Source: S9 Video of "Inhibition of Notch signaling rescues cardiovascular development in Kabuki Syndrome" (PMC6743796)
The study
The authors made zebrafish mutants in kmt2d, the gene most often mutated in Kabuki Syndrome, and examine heart and blood vessel development and the part played by Notch signalling, using live imaging and drug treatment.

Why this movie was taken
It is one of a set of four comparing wild-type and kmt2d mutant embryos given DMSO (solvent control) or DAPT, a γ-secretase blocker that inhibits Notch signalling. This one is the wild-type embryo given DAPT (50 µM, 1 to 2 dpf, then washed out). The caption's genotype class is wild type/heterozygous. The tg(kdrl:GFP) transgene marks endothelial and endocardial cells; the image is grayscale and inverted, so GFP appears dark. Single panel, confocal maximum intensity projections, cranial-lateral view of the aortic arch region, head to the left. Filming began at about 2 dpf, with an image every 20 min for a stated 10 h; the file has only 20 frames, so its exact time span is unsure. No clock is printed. Scale bar 50 µm.

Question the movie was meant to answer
How do endothelial cells and vessels in the aortic arch region behave in a wild-type embryo after DAPT treatment?

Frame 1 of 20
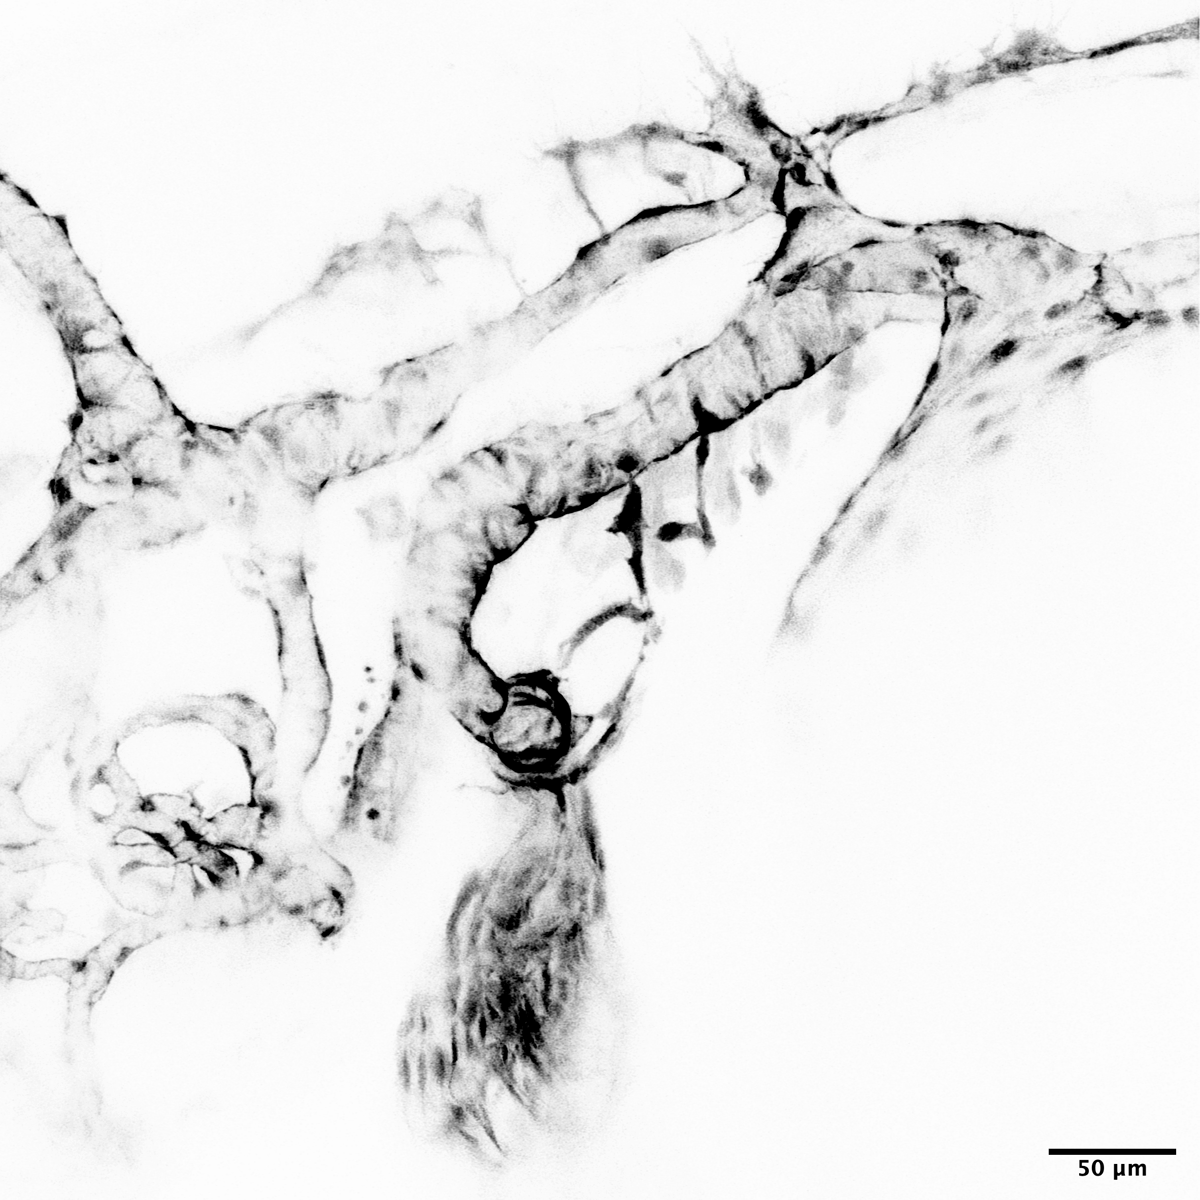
Endothelial cells here line the vessels that link the heart to the head and trunk circulation. Blood leaves the ventricle through the outflow tract, passes up the paired pharyngeal arch arteries and reaches the dorsal aorta, while head veins return it through the common cardinal vein. At about 2 dpf the front arches normally carry flow and the rear ones are still being finished: in other work the fifth and sixth become tubes by about 50 hpf and carry flow by 52 hpf [PMC10114070]. In other vessels, Dll4–Notch signalling limits how many cells become migratory tip cells. DAPT blocked that brake from 1 to 2 dpf, so the movie asks how otherwise normal endothelium behaves after washout.

The large curved artery and its neighbours are already wide, continuous tubes, open enough to carry blood, though flow itself is not visible. Other parts are unfinished. A row of thin strands with strongly labelled cells hangs beneath the curved artery, where rear arch arteries would be expected, so these are probably arch arteries that have not yet opened. From the dorsal junction, probably part of the head veins, a dense strand without visible lumen runs tailward, and fine filopodia bristle from both. A compact, strongly labelled ring at the artery's ventral end may be a lumen seen end-on, near the outflow tract. The streaked ventral mass is probably endocardium, smeared by beating during scanning. One frame cannot tell whether the sprouts are extending or retracting, or whether DAPT altered them.

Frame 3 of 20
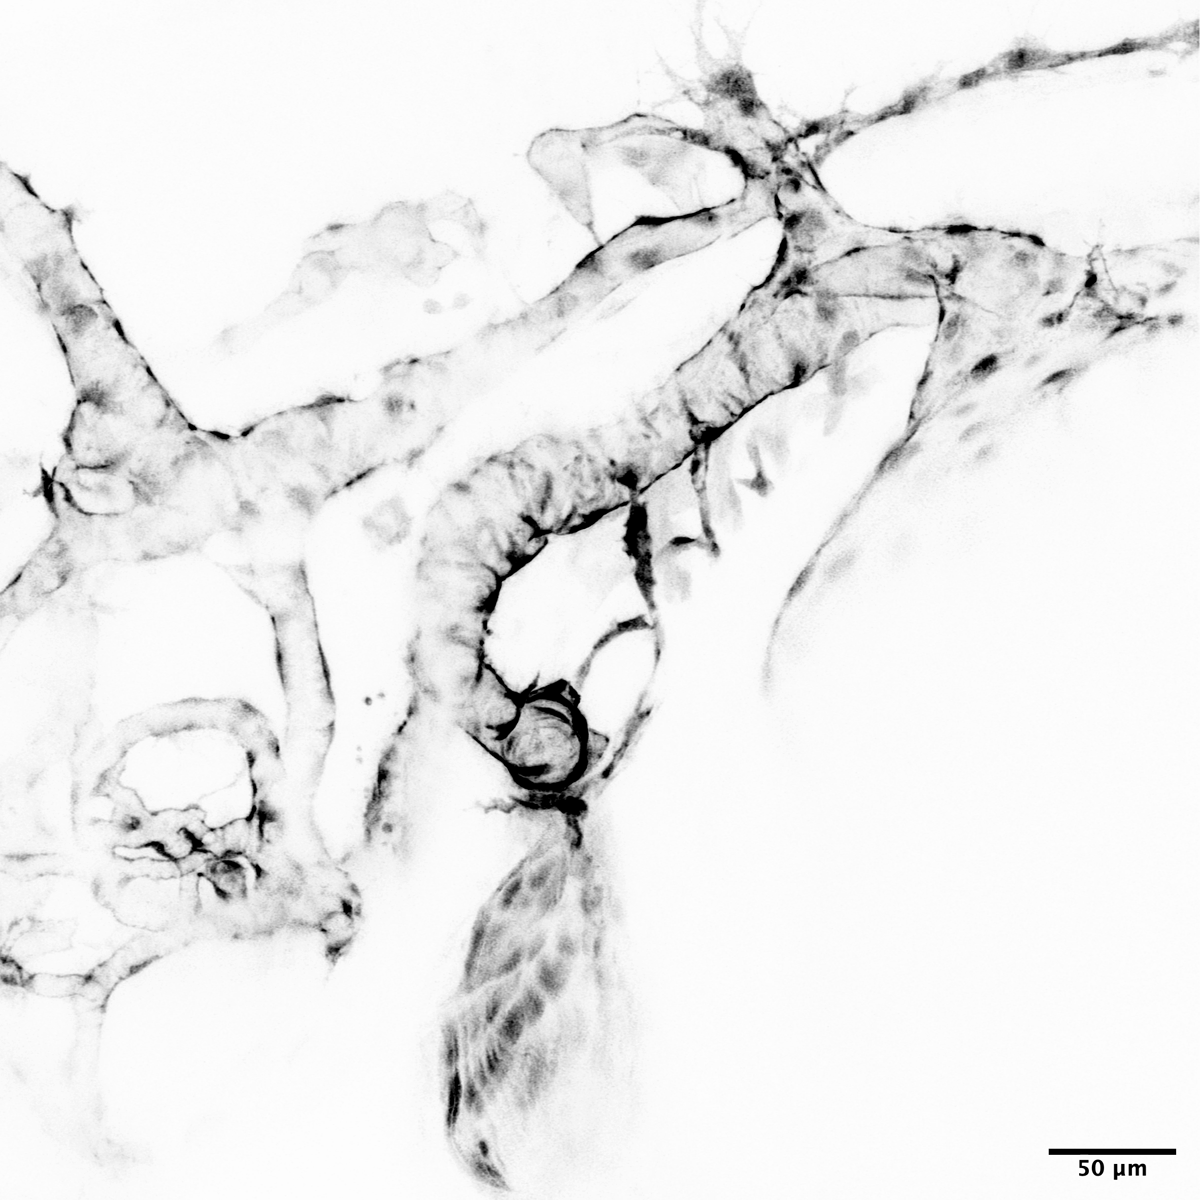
The endothelium is still sprouting and remodelling while the main arteries keep their layout. Over roughly 40 min at the stated interval, the dorsal sprout advances: its strongly labelled cell body moves farther from the junction, and long filopodia fan out ahead of it. This is tip-cell behaviour, in which actin-driven protrusions explore while the stalk follows, probably along a VEGF gradient. Without the DMSO control, it cannot be called a Notch effect.

On the head side of the same junction, a thin side branch has become a broader loop with separated walls by frame 3, which suggests that a lumen is opening, probably by inflation from the connected vessel. The strands beneath the large curved vessel persist, but their cells change shape and one segment thickens, so they look like living, rearranging connections.

The ventral mass now resolves into a sheet of polygonal cells, supporting endocardium. Its changing outline probably reflects sampling at different phases of the heartbeat, not growth.

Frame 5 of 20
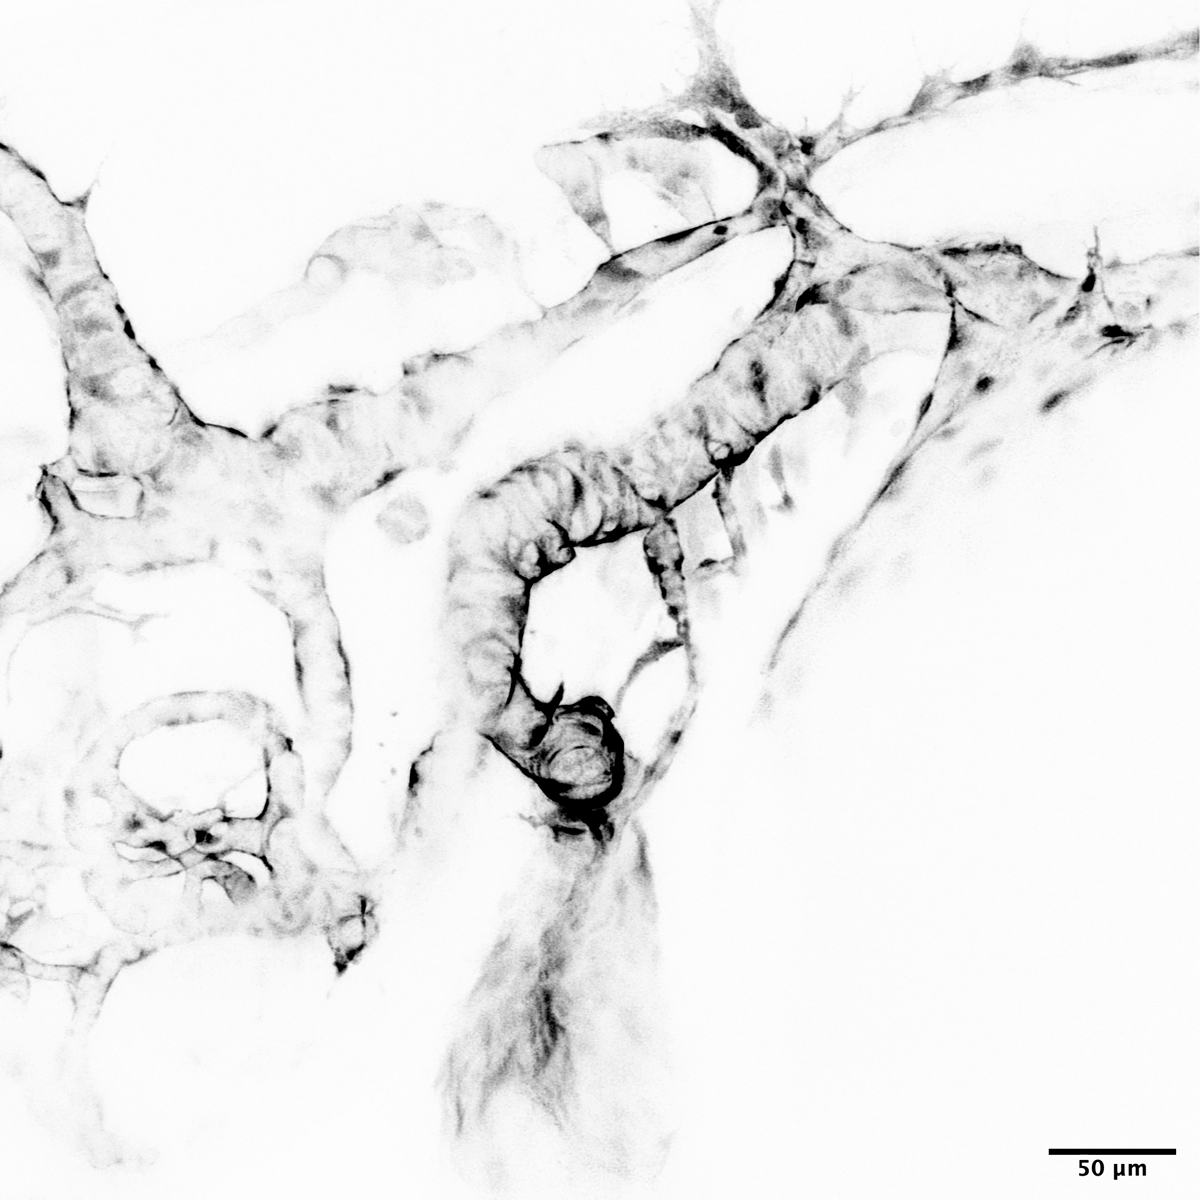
One of the thin connections beneath the large curved artery is probably changing from a cord of endothelial cells into a tube. Its upper segment was uniformly dense at frame 3, but by frame 4 it has two labelled margins around a paler core, and this persists at frame 5. Separated walls suggest a lumen opening, either between the cells or by inflation from the artery above. Cells flattening or rearranging could look similar, and flow is not visible. The lower segment stays narrow, so this probable route between the artery and the ventral ring, perhaps a later arch artery in assembly, is not yet evenly open.

At the dorsal junction, the leading sprout lengthens again: its compact cell body stretches into a tapering process that reaches beyond the field. The curved artery and ring shift tailward together by about 12 µm, and the dorsal junction moves the same way about half as far, so this is probably settling or growth of the whole embryo rather than vessel migration.

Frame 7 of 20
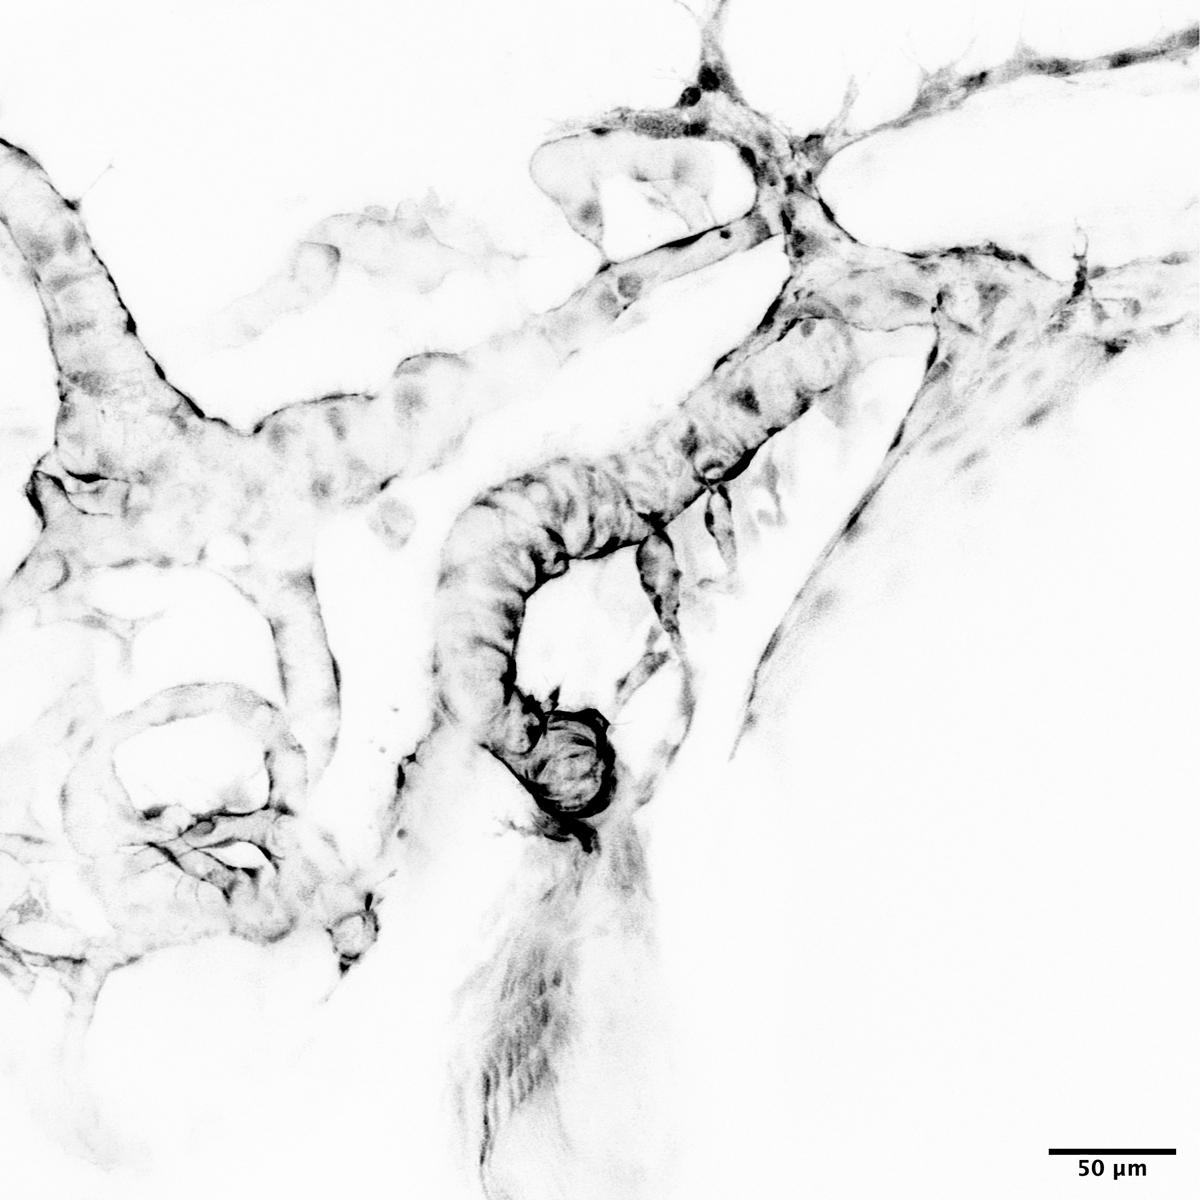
The two short branches beneath the curved artery are probably opening from the artery downward. The longer branch's upper segment swells into a teardrop, at frame 6 and more at frame 7, with a narrow neck at the artery and a thin lower thread. The shorter branch, nearer the tail, gains two margins around a paler core. This pattern fits lumen inflation from the pressurised artery, with the lower cells not yet open, though cells bunching together could also widen the cord. The side strand toward the ventral ring thickens and looks gapped near its junction, so its connection may be rearranging.

At the dorsal junction, a cell at the sprout's base has probably just divided. Its broad, diffuse body at frame 6 is replaced at frame 7 by two compact, rounded, strongly labelled cells lying side by side, each about 7 to 8 µm across, as daughters look before they spread again. The division itself falls between frames, so two neighbouring cells rounding up or moving in cannot be excluded. Division would supply cells to the growing stalk. The adjoining loop becomes smoother and rounder, supporting the earlier lumen reading.

The ring and curved artery now shift about 4 µm back toward the head, which makes embryo movement likelier than steady tissue growth for their earlier tailward shift.

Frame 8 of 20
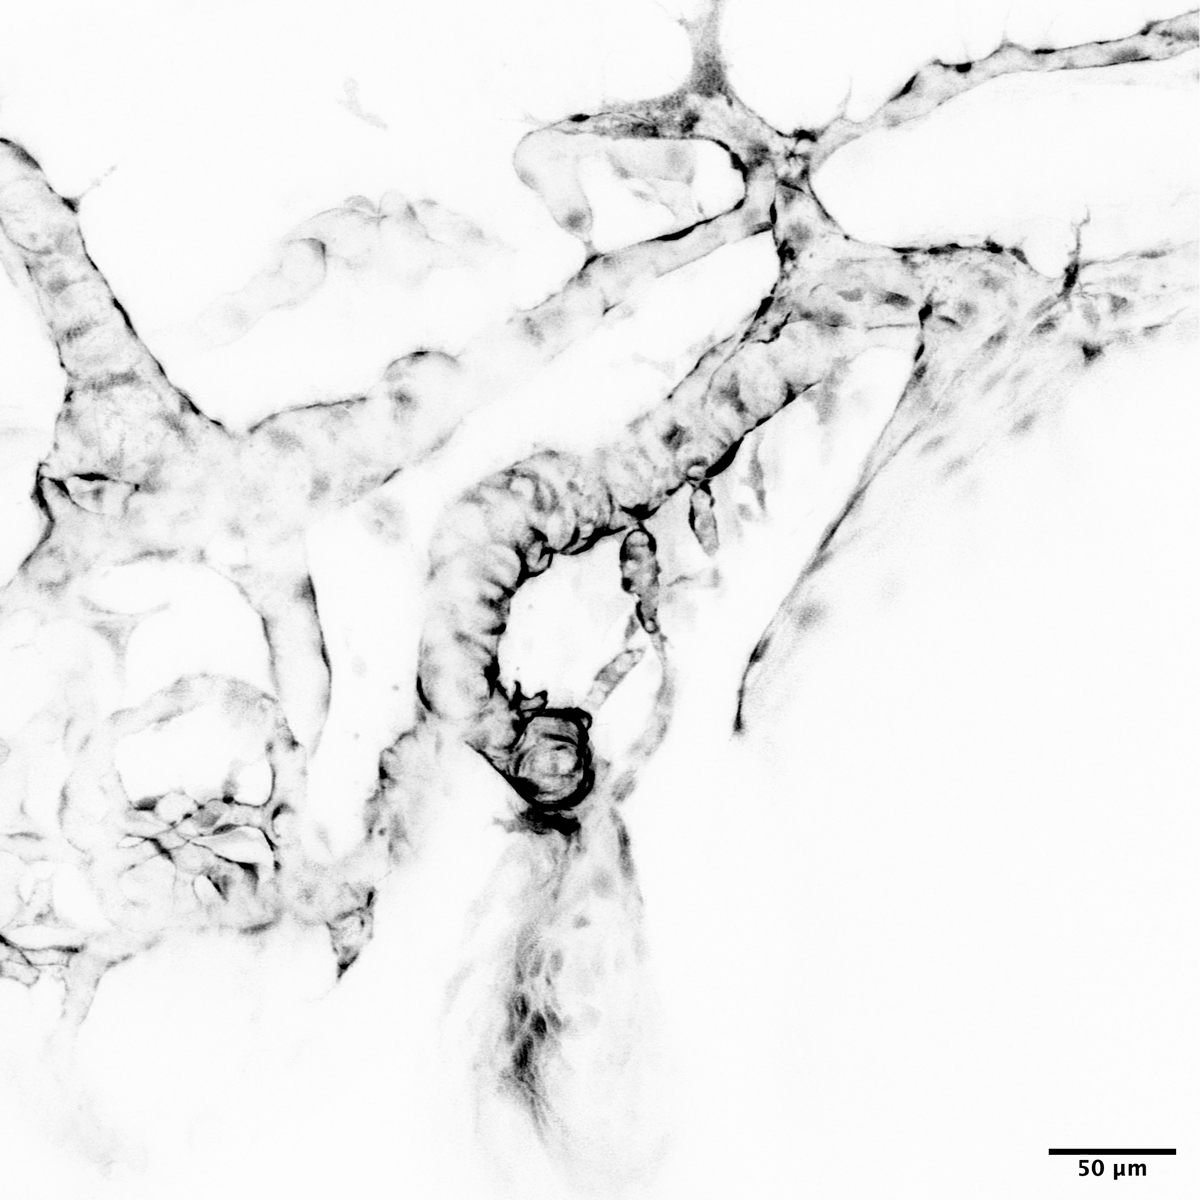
The dense strand that runs tailward from the dorsal junction, probably a head vein, opens into a tube within this one interval. Until frame 7 it is a solid cord of strongly labelled cells with filopodia; at frame 8 almost its whole visible length, more than 100 µm, has two labelled walls about 14 µm apart around a pale core, and many of the filopodia are gone. Opening along such a length at once fits fluid entering from a connected vessel and inflating it, though flow is not visible.

The developing connection beneath the curved artery is probably forming lumen in separate pockets that have yet to join. The longer branch now ends in a rounded, fully outlined cap, with only a faint link across a pale gap to the artery, and several paler compartments lie inside it. The side strand toward the ventral ring has also gained two nearly parallel margins, and the lower thread is broader. This weakens my earlier idea of inflation from the artery downward: the closed-looking cap and the opening far from the artery fit local lumen formation, by vacuoles or by cells separating, though a fine channel could be missed.

At the dorsal sprout's base, the two rounded cells are no longer distinct, and a broad, diffuse sheet occupies their place, as expected if daughter cells have re-spread into the stalk.

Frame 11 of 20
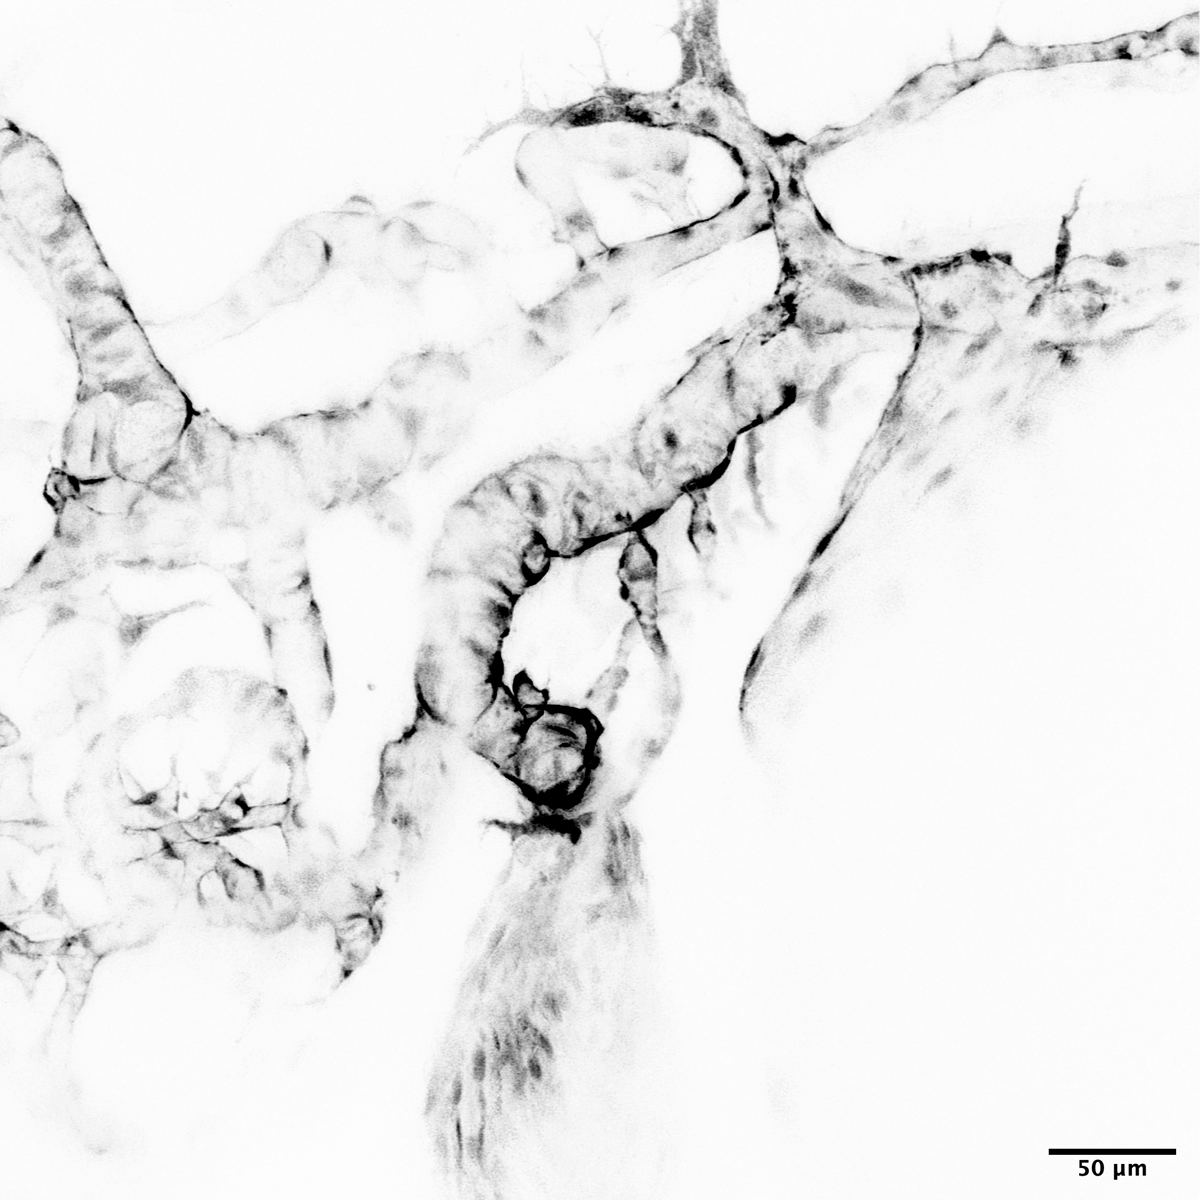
The longer branch beneath the curved artery is probably merging its separate lumen pockets and remaking its joint with the artery. Its several compartments give way to one larger pale space near the top by frames 10 and 11. The rounded cap becomes a point, with two strongly labelled margins converging on the arterial wall. The lower thread widens into a pale, two-walled tube reaching past the ventral ring, which supports opening at several sites. Its narrow neck may still be closed, and no flow is visible. The side strand stays thin where it meets this branch, while the shorter branch narrows again, so opening there is not steady.

At the dorsal junction, a second sprout forms on the head side: strongly labelled endothelium above the loop sends a tapering process roughly 35 µm beyond its densest part, with filopodia along its upper edge. On the tail side, a single strongly labelled cell standing on the edge of the venous sheet also lengthens, its tip advancing by roughly 12 µm. Tip-cell behaviour therefore continues after DAPT washout, but without the DMSO control it cannot be called excessive. The tailward vein that opened at frame 8 stays open, unlike the branches beneath the artery.

